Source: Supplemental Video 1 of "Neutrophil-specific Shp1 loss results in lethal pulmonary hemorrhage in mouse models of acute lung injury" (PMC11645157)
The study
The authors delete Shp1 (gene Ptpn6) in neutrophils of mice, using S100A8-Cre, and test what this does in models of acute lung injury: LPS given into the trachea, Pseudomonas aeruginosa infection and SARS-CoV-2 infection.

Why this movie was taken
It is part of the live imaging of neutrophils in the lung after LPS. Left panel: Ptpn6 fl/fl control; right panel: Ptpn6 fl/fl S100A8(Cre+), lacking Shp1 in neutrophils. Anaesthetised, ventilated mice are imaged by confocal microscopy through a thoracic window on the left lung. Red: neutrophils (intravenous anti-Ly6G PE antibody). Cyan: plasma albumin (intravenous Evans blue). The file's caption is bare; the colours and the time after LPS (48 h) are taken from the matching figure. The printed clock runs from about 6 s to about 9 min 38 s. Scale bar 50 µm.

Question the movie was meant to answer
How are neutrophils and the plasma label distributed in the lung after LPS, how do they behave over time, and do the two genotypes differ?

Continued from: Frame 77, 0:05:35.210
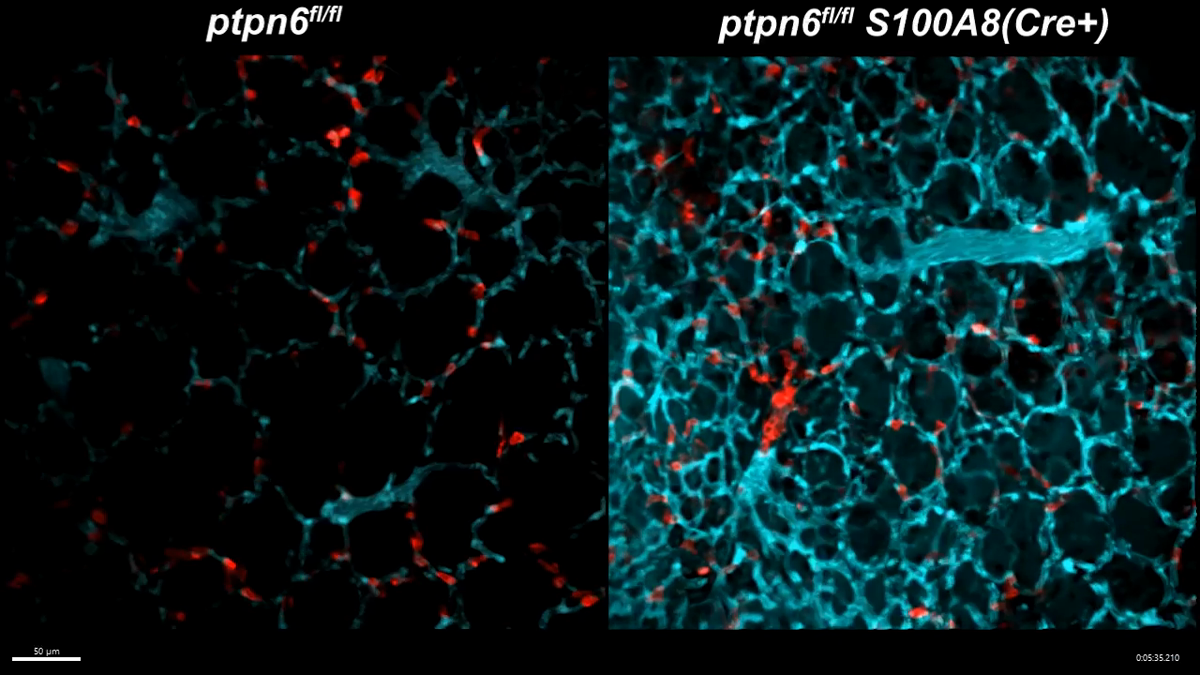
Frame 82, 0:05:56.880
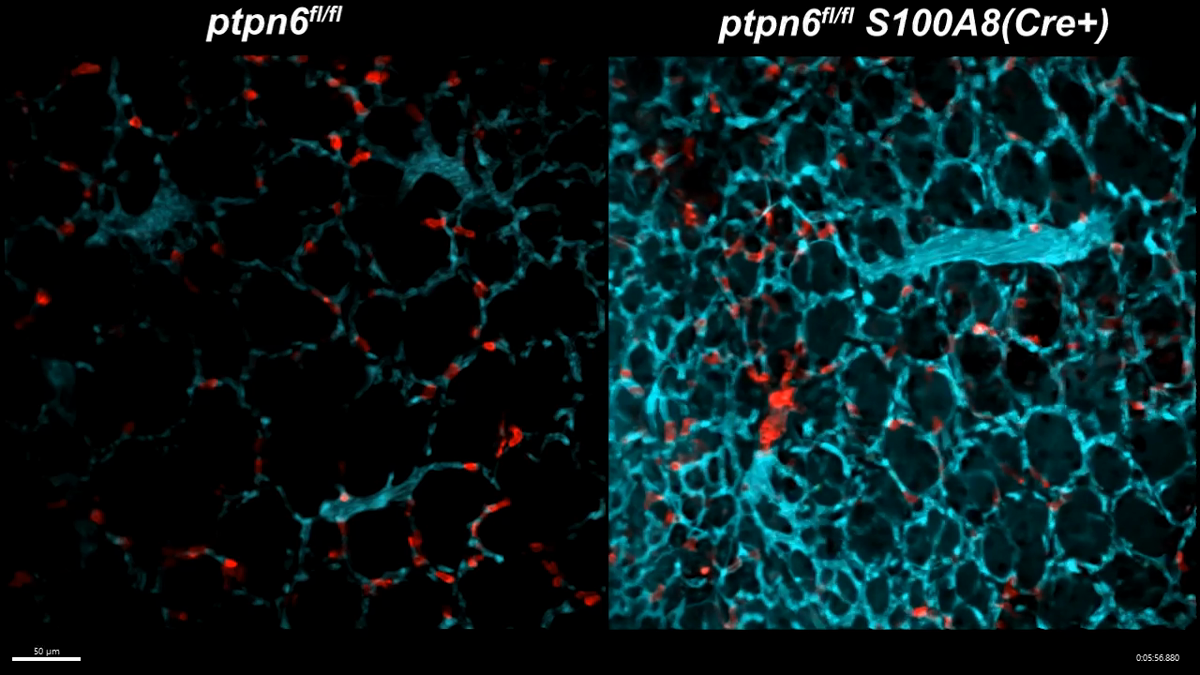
Control neutrophils show that small groups can come apart: the cluster near the upper vessel shrinks from about 5:48 and is down to a single cell by 5:52, while the one toward the field's edge holds. The long neutrophil on the other side of that vessel is gone by 5:43. A pale profile in a septum becomes a bright, compact cell at about the same time. Another lodges at the end of the lower vessel by 5:52, in the very place that an earlier cell vacated at about 5:00, so arrivals again offset departures and a site can be refilled.

In the Shp1-deficient lung, a pale profile on the large vessel's lower wall at 5:43 lies about 13 µm nearer the tapering end at 5:52, where it is intense, and is gone at 5:56. Overlapping Ly6G and albumin signals and motion in the same direction as before fit a neutrophil rolling at about 1.5 µm per second before flow carries it off. One also appears in a septum below that vessel at 5:56.

The neutrophil on the wall of the lumen beside the mass is still there, and the mass keeps its core and its advanced edge. Mutant alveolar haze is brighter than at the start but steady over these seconds.

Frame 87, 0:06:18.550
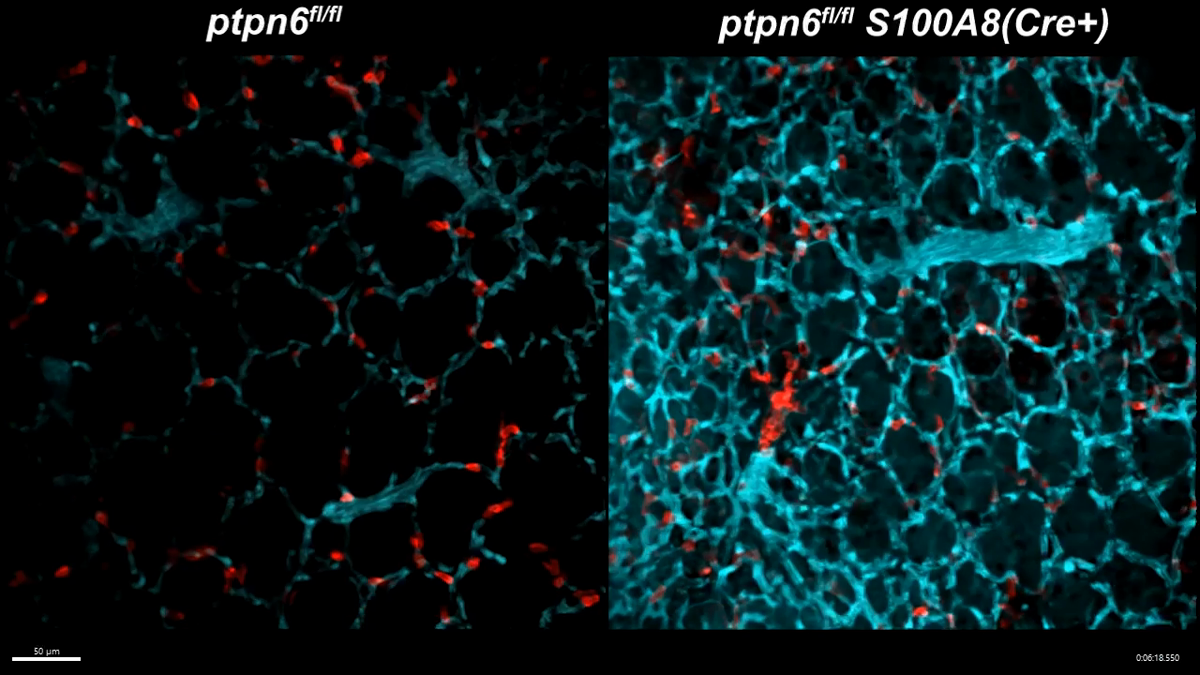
Control neutrophils in groups partly disperse or re-form along the septa within tens of seconds. A pale profile that had stretched along the curved septum near the lower vessel at 5:52 is gone by 6:01, leaving its neighbours in place, which fits a cell slipping past others that hold. The compact cluster toward the field's edge spreads into an elongated strand along its septum by 6:05, as if cells were lining up in a narrow capillary. Arrivals replace losses: a neutrophil first seen as a pale, curved profile at 6:05 is compact and bright nearby by 6:09 and still there at 6:18, again fitting passage followed by lodging. The chain below the lower vessel and the new cell at that vessel's end do not move.

Shp1-deficient neutrophils exchange less obviously here. A cell at a septal junction dims and stretches at about 6:09, and is fainter by 6:18, so it may be moving on or leaving focus. The ring-like profile and the bright cells around the neighbouring alveoli stay, which favours sustained retention. On the wall of the albumin-filled lumen, the single neutrophil also stays, and the edge of the mass has stopped advancing. Mutant alveolar haze, about two-thirds above its starting level, is steady in this interval.

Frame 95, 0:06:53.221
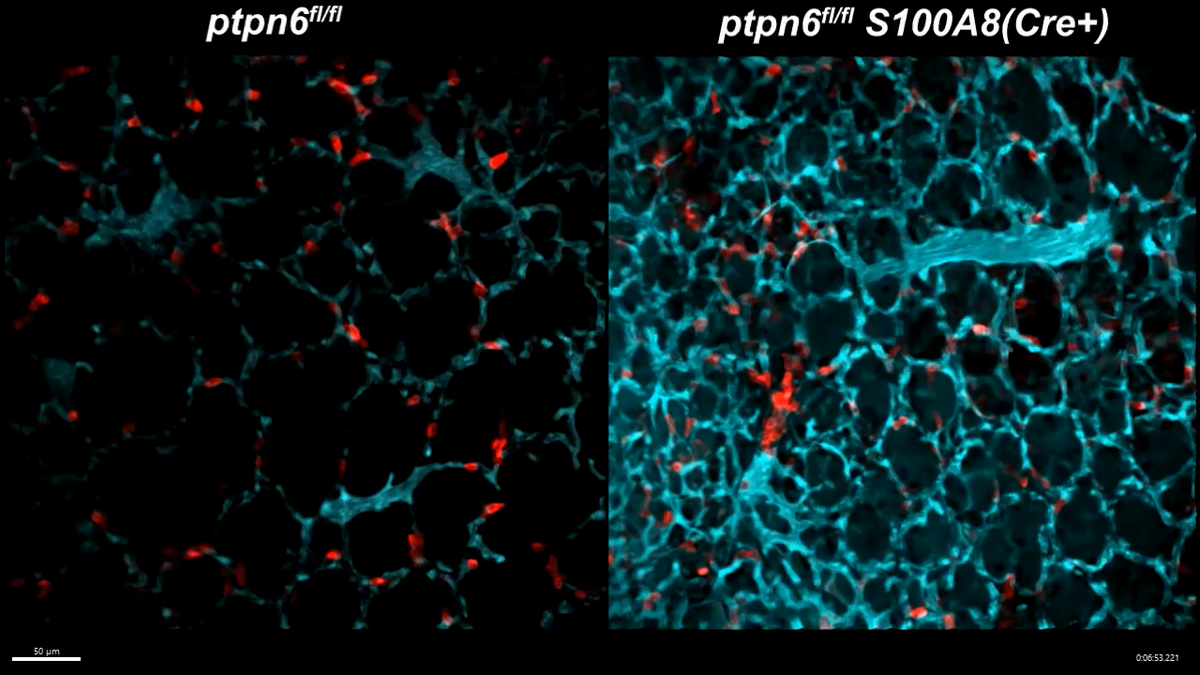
Control neutrophils keep arriving quickly and stopping for very different times. A bright neutrophil appears at the margin of the upper vessel by about 6:40, with no visible approach, and stays at least 13 seconds. This fits delivery by flow followed by arrest, on the vessel wall or in an adjoining capillary. The cell that lodged at the end of the lower vessel by 5:52 is still there at 6:53, a stop of more than a minute, and the cell beside the upper vessel has not left since the movie began. A neutrophil also occupies a central septum by 6:53, while the group at the field's edge thins, so gains accompany losses around cells that hold.

Shp1-deficient neutrophils around the alveoli mostly hold their sites too. One long, thin profile along a septum fades by 6:53, but nearby septal detail shifts, so focus could explain this better than departure. The neutrophil in the lumen beside the mass is slowly moving along it toward the mass, a few micrometres since 5:35, which fits crawling rather than drift in flow. The mass keeps its core and edge, but its side branch remains separate cells and its Ly6G-positive area is somewhat smaller than before 5:00, through focus, loss or both. Mutant alveolar haze is steady in this interval.

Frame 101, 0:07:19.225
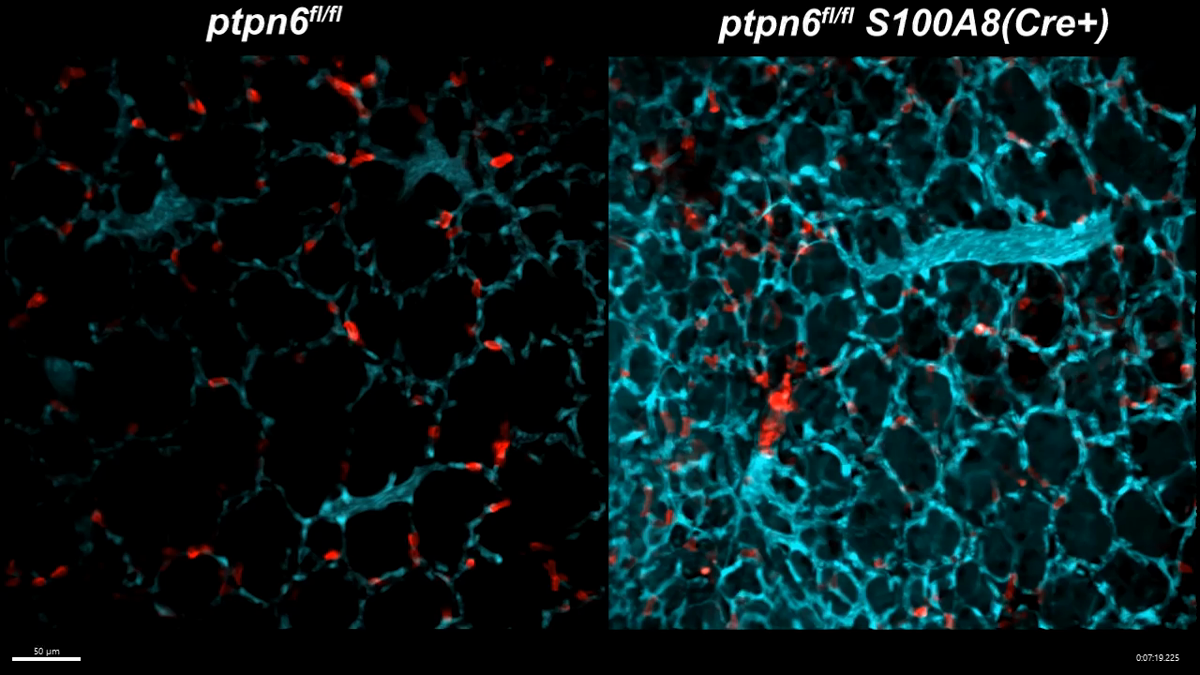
Neutrophils lacking Shp1 still arrive and arrest in individual septal capillaries, away from the aggregate. In the septa among the lower alveoli, a pale profile appears at about 7:02, becomes a distinct neutrophil close by at about 7:06 and holds there through 7:19. This fits delivery by flow followed by lodging at a narrow or adhesive segment, much as in the control. Most mutant cells around the neighbouring alveoli keep their sites.

Control neutrophils hold as well. The one that reached the upper vessel's margin at about 6:40 is still there, a stop of nearly 40 seconds, and the two neighbours above the lower vessel and the cell at its end also keep their places.

The mutant mass keeps its core and its edge against the albumin, and the single neutrophil on the wall of that lumen continues its slow approach. The large vessel's lumen looks grainier from about 7:06, so texture is a weaker guide to slow flow beside the mass than I suggested earlier. Alveolar albumin shows no clear rise in this interval.

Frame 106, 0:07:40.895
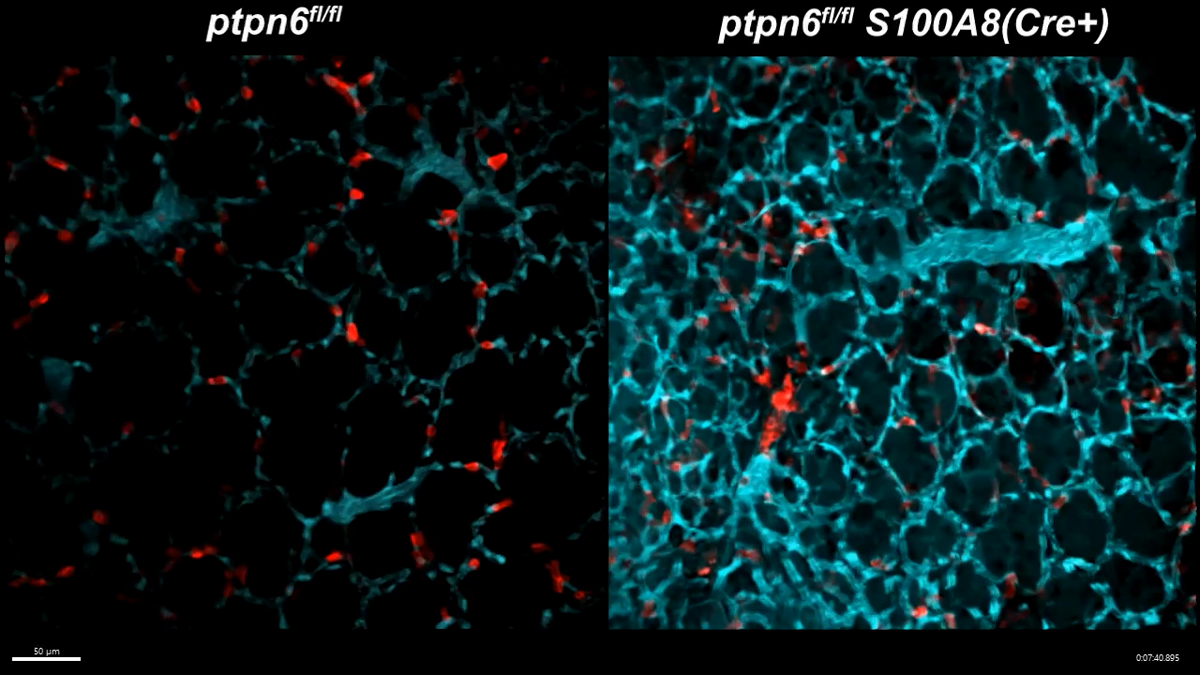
Neutrophils lacking Shp1 can arrive and stop beside others already lodged in the capillaries, so small groups may grow cell by cell. Near the tapering end of the large vessel, a pale, stretched profile appears at about 7:23. By 7:27 a compact, bright neutrophil sits almost at the same site, against an existing group, and it stays through 7:40. Fast passage followed by arrest fits best. Adhesion to the neighbours or wall could hold it, but so could a shared narrow segment. Among the lower alveoli, a neutrophil, probably the one that lodged at 7:06, dims from about 7:32, so it may be moving on or leaving focus.

In the control, one of two neighbours beside the upper vessel turns pale at 7:23 and is gone by 7:27. Another neutrophil occupies the septum just beyond by 7:36, perhaps the same cell after a short hop. The cell at that vessel's margin has now stayed about a minute.

The mutant mass keeps its core and albumin boundary, and alveolar albumin shows no clear rise.

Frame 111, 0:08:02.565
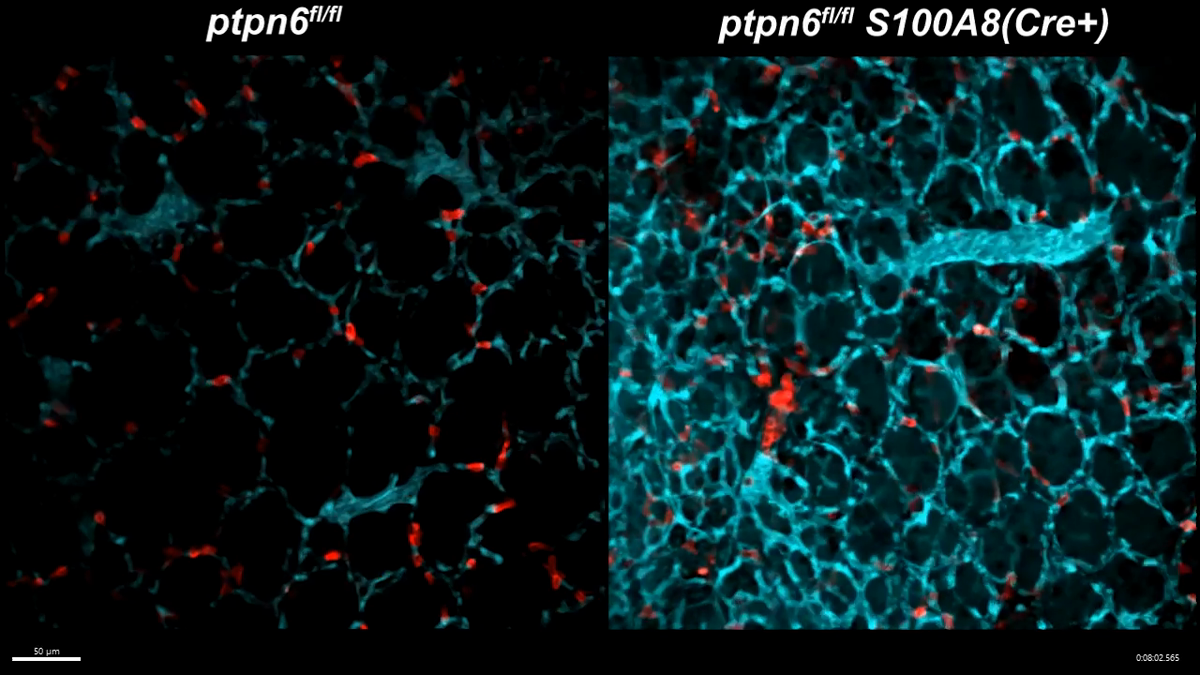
Control neutrophils are being released after stops of very different lengths, which is how a slowly transiting capillary pool turns over. The cell that arrested at the upper vessel's margin at about 6:40 stays through 7:58, when a pale profile lies against it, and is gone by 8:02. Its stop therefore lasted about 80 seconds and ended within a single frame interval, fitting loss of adhesion or deformation past a narrow segment followed by rapid carriage in flow. On the vessel's other side, one of two neighbours has already left by 7:45 while the other, there since the start, holds. The group above that vessel thins from about 7:58.

Shp1-deficient neutrophils mostly keep their sites. The cell that joined a group near the large vessel's tapering end at 7:27 has now stayed about 35 seconds. Among the lower alveoli, a long, thin profile becomes clearer along a septum, possibly a cell moulded inside a capillary, although nearby septal detail changes with focus.

The neutrophil in the albumin-filled lumen keeps crawling toward the mass, now about 10 µm from where it appeared. Crawling this slow needs adhesion to the wall, and it shows that the lumen is not swept clear. The mass keeps its core and edge, and alveolar haze changes little in this interval.

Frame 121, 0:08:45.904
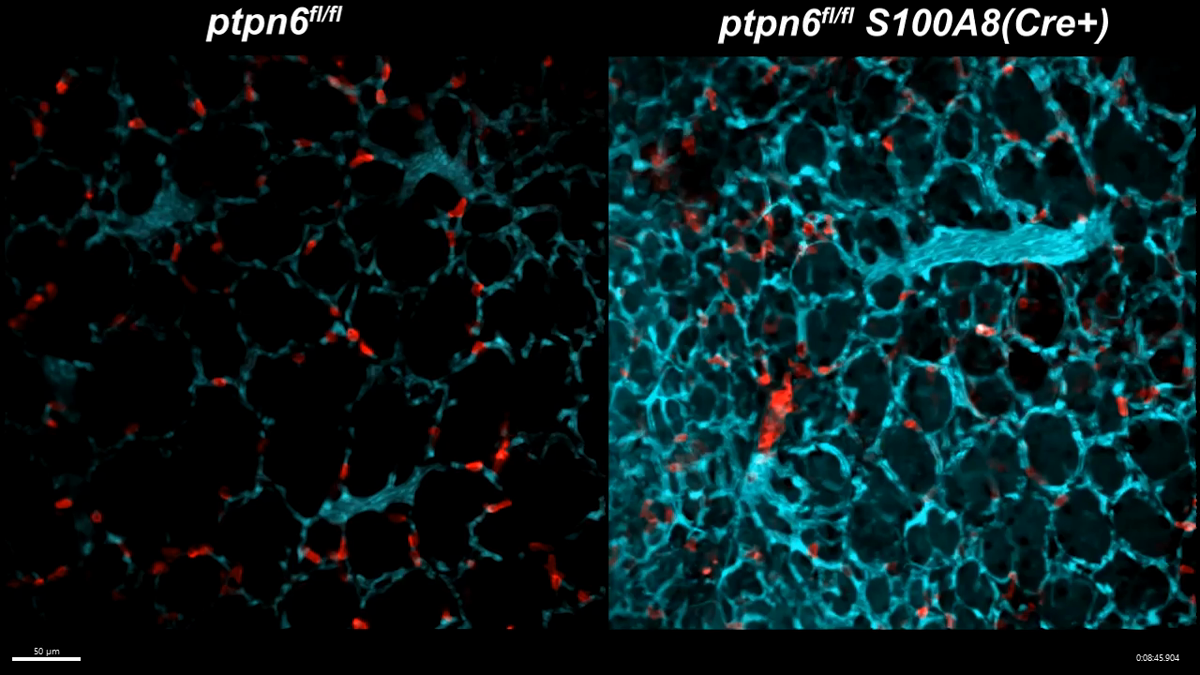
Neutrophils keep lodging in both capillary beds. In the control, cells gather beneath the lower vessel from about 8:15, and by 8:45 separate profiles lie in the adjoining septa, with another just above the vessel. A second neutrophil now adjoins the bright one in the central septa, while the chain below the lower vessel is shorter. Groups thus form and spread as cells share the same narrow paths.

Shp1-deficient neutrophils also arrest singly. Below the large vessel, a pale profile at about 8:24 becomes a compact cell by 8:32 and is still there at 8:45; a small pale one appears in a septum above that vessel at about 8:32. The thin septal profile noted at 8:02 fades, and the group near the vessel's tapering end looks smaller, through departure or focus.

The neutrophil crawling in the albumin-filled lumen has closed on the mass, about 14 µm from its first position. That is roughly 4 to 5 µm per minute, slower than the 10 µm per minute reported for crawling neutrophils in uninflamed mouse lung [PMC11615809]. It may be about to join the aggregate, which would make this a way for it to grow. The mass itself is smoother and narrower, but surrounding septa change too, so shedding is not established. Alveolar haze shows no clear rise in this interval.

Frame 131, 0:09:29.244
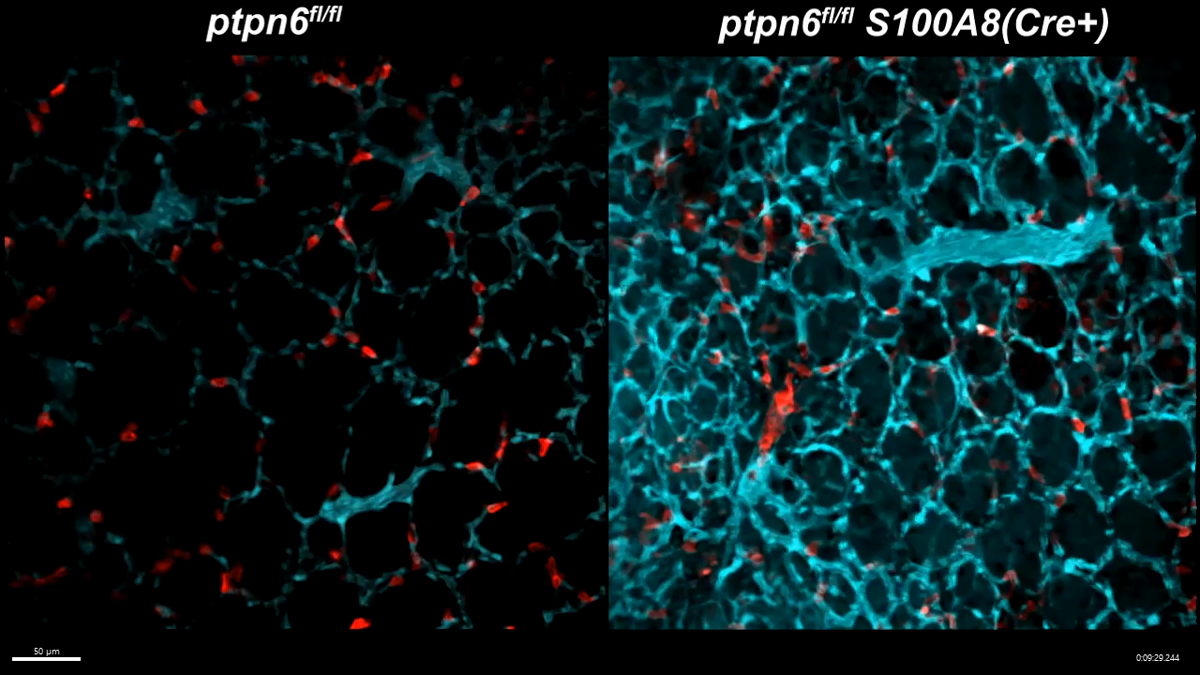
Neutrophils of both genotypes still enter and stop in capillaries, but only the Shp1-deficient field holds a large, stable aggregate. Control neutrophils that gathered beneath the lower vessel around 8:45 have mostly dispersed by 8:54. A new cell lodges in septa toward the field's edge by 9:16 and remains at 9:29, and an elongated one lies between the two upper vessels from about 8:50. Some groups are therefore temporary collections in shared capillary paths, while single control cells, such as the one beside the upper vessel, have held one place for more than nine minutes.

In the mutant, a pale, stretched neutrophil appears among the alveoli below the large vessel at about 8:50, is compact by 8:54 and stays through 9:29, fitting delivery by flow and arrest. The group at the large vessel's tapering end is prominent again, so its smaller look at 8:45 was probably focus, or cells have been replaced.

The mass has kept its core for nearly nine and a half minutes, supporting stable adhesion or trapping, and the crawling neutrophil has reached the pale tip of the mass in the lumen. Mutant alveolar haze did rise over the movie, mostly between about 2:20 and 6:00, and has been nearly level since. It fell in some alveoli, and septal detail changed too, so leak and focus are not separated. One field per genotype cannot establish a general difference.

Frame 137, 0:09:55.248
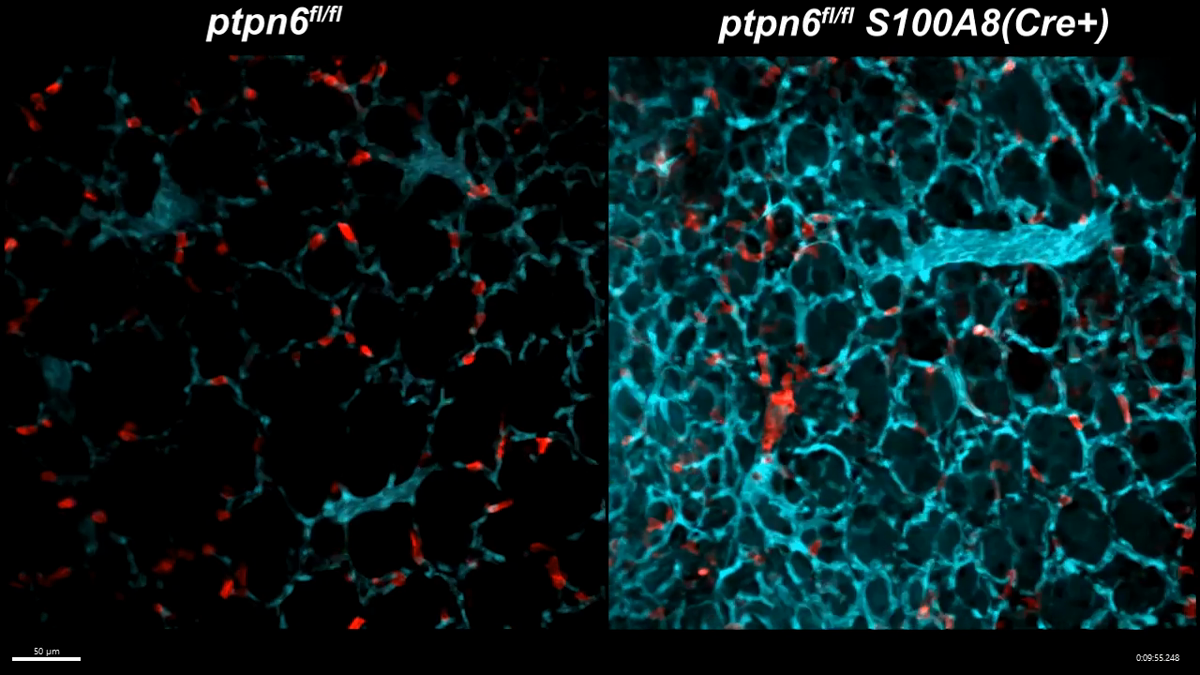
Control neutrophils again change shape and shift as they pass through the capillary bed, while many hold. In septa between the upper vessels, a stretched neutrophil with a pale tail becomes compact and bright by about 9:38 and stays through 9:55. This fits a cell pulling through a narrow segment and then rounding up as it lodges. A cell at the alveolar edge below the upper vessel at 9:29 is gone by 9:38. In the septum above the lower vessel's tip, a dim neutrophil slides about 16 µm toward the vessel between 9:42 and 9:46, a jump within one sampling step, while the bright cell at the tip itself stays, more than four minutes after it lodged.

Shp1-deficient neutrophils change little over these 26 seconds. Several bright cells around the alveoli below the large vessel hold the same septal sites, consistent with adhesion or mechanical trapping. The mass keeps its core, with the crawling neutrophil still close to its tip in the lumen. Its upper part looks more broken by 9:55, but one septum thickens and others change at the same moment, so focus explains this better than shedding. The same focus change probably explains a small further step in alveolar haze.

